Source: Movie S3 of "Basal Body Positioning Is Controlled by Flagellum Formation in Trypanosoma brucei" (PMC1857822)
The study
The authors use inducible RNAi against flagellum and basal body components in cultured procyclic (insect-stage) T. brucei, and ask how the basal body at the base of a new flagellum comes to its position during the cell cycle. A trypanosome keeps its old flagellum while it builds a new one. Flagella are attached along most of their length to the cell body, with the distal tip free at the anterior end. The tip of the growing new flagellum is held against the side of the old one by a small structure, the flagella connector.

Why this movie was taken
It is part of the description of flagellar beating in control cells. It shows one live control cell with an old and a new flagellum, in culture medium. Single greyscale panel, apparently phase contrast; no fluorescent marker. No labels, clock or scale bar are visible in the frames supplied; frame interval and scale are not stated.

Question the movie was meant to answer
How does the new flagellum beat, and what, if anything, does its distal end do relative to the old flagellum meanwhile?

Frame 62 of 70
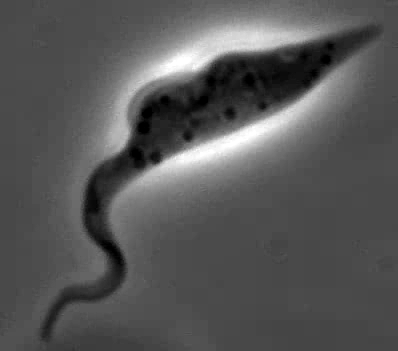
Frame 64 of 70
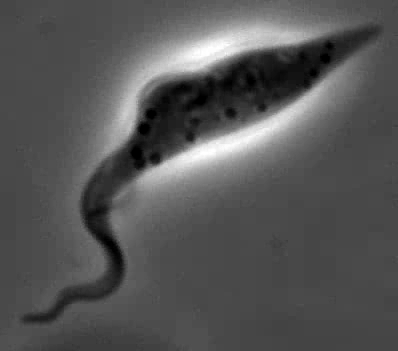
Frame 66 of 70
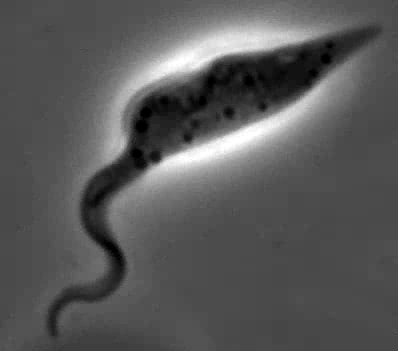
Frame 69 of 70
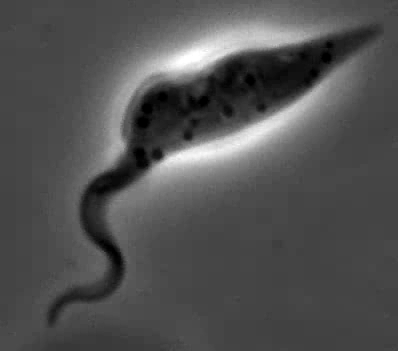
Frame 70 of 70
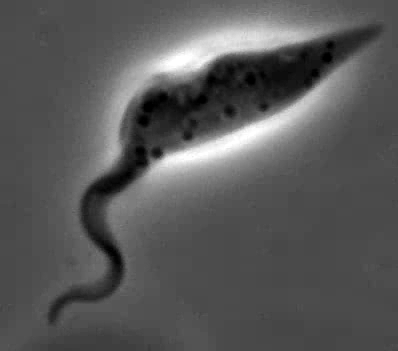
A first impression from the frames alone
The body's shoulder bulges forward under a widening rim as the strand end retreats. Seen: a pale rim over the anterior shoulder, wide already at 62 but relaxed at 64, widens again through 66-69. The shoulder comes to overhang the pinched junction, and the notch behind it deepens. Note 4 recorded strong flank bowing with the first retreat too. Inference: shaft length pushed back from the anterior may be stored as a buckle or larger bend over the attached region, so tip sliding could set how much force reaches the cortex and perhaps the basal bodies. Only two events support this, and the wide rim at 62 precedes the retreat, so a bend could instead pull the tip back.

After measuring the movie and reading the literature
One shoulder bulge as a flagellum tip retreats
In the last frames of one dividing trypanosome, the new flagellum's tip slides back while the front of the body bulges forward, but the smaller slide earlier in the same movie shows no such bulge (1 of 2), so the two are not shown to be linked.

The test the finding most needs, a repeatable relation between tip position and shoulder shape, came out against it: the bulge accompanies 1 of 2 tip retreats in 1 cell. Wave direction, force, basal body movement and repetition in another cell could not be tested.

A dividing trypanosome carries two flagella along one flank, the tip of the new one tied to the side of the old. In Movie S3 the old flagellum's distal coil is nearly still, so a dark strand end in the narrow neck, taken to be the new flagellum's tip, can be followed.

Between frames 65 and 70 it retreats about 29 px (26 px after correction for body movement). The front shoulder swells forward: uncorrected protrusion in frames 67-70 exceeds every earlier frame. The pale rim and the notch leave their earlier range only in frames 69-70. Drift, focus and repeated frames do not explain this. The wide rim reported at frame 62 measures as ordinary.

The earlier retreat, frames 10-19, is about 7 px after correction. There the shoulder does not bulge, the rim is narrow and the notch almost vanishes. The mid-flank bows instead, barely beyond ordinary beating. With both events left out, tip position does not predict rim, notch or mid-flank height (r 0.01 to 0.10), and its weak relation to shoulder protrusion has the opposite sign to the claim.

A weak geometric link remains possible. The projected flank outline is longer than usual in both retreats, but by only about a quarter of the retreat, and a similar length occurs elsewhere in the movie. Time order is mixed: outline length tends to follow the tip, whereas shoulder protrusion relates at least as well before it. The best account, inferred at about even odds, is a large slow bend that deforms the body and draws the tip back together. What causes what is untested.

The paper already reports the retreat, ties it to the switch to tip-to-base beating, and separately proposes that base-to-tip waves press on the connector and move the basal body. The passages and figures opened (4, 7 and 9) do not show the bulge. Deformation of the trypanosome body along with its attached flagellum is known from swimming cells. The other control movie could not be tracked reliably; the mutant's new flagellum is detached.

What is left as new is one shape change in one cell, ending with the file. Several switches in immobilised cells with labelled tip and basal bodies, at high frame rate, would decide it.

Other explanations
1. The tip slides first and feeds surplus shaft into a bend (about 20%). For: the outline lags just given; large retreat with large bulge in 66-70. Against: no shoulder bulge in event 1 (1 of 2); uncorrected protrusion relates at least as strongly before the tip (r = 0.52, 0.61, 0.56 at 3 to 1 frames before) as after (0.40, 0.34, 0.25), the other order. With both events left out, body-corrected tip position is unrelated to rim (r = 0.01), notch (0.10) and mid-flank (0.01). Transfer of load to the cortex or basal body is untested.
2. Chance meeting of a high-amplitude beat phase and a tip shift (about 18%). For: one shoulder event, ending with the file; rim, overhang and notch leave their range in only two frames each. Against: protrusion exceeds every earlier frame in four frames running.
3. Roll or tilt of the anterior cell that changes the profile (about 12%). For: one projection; the neck darkens and narrows in 67-70. Against: old-flagellum coil and lower body edge nearly still, focus steady.
4. Drift, focus change or splice: excluded as main cause.

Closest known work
Nearest: PMC1857822 (passages opened): same movie; reports the tip shift and the force model. Left as new: one body-shape change accompanying one of the two retreats.
PMC3499580 (passages opened): bloodstream forms; base-to-tip beats slower and frequently larger in amplitude, cell body curvature adapts with the flagellum; same kind of deformation, but one flagellum and no connector.
PMC4731218 (passages opened): connector architecture; its abstract says the connector moves independently of new flagellum growth; nothing on bend-linked retreat in the passages found.
PMC3860315 (passages opened): bloodstream groove at the new tip; no beating or bulging in the passages found.
PMC9826329, PMC6771564, PMC9536576: abstract openings only, not opened.

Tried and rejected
Whole-movie correlations with the corrected tip (protrusion -0.48, rim -0.57; p = 0.03 and 0.015) favour the claim but vanish or reverse without the last event: protrusion 0.21 in frames 1-64 (p = 0.33) and +0.52 in 22-64 (p = 0.026), notch +0.31 in 1-64 (p = 0.033), all opposite to the claim; with both events left out protrusion is +0.31. Mid-flank against tip in 1-64 was -0.41 (p = 0.017) uncorrected, -0.25 (p = 0.067) corrected. Many metrics were tried without correction for multiple tests, and the smallest p possible was about 0.015. Outline thresholds 85-95 failed in some frames; 75 worked in all 70. Wave direction by frame matching often hit its search limit, so none is claimed. S2 tip tracking changed with threshold and sign, so its null does not count. Time and length scale of S3 are unknown.

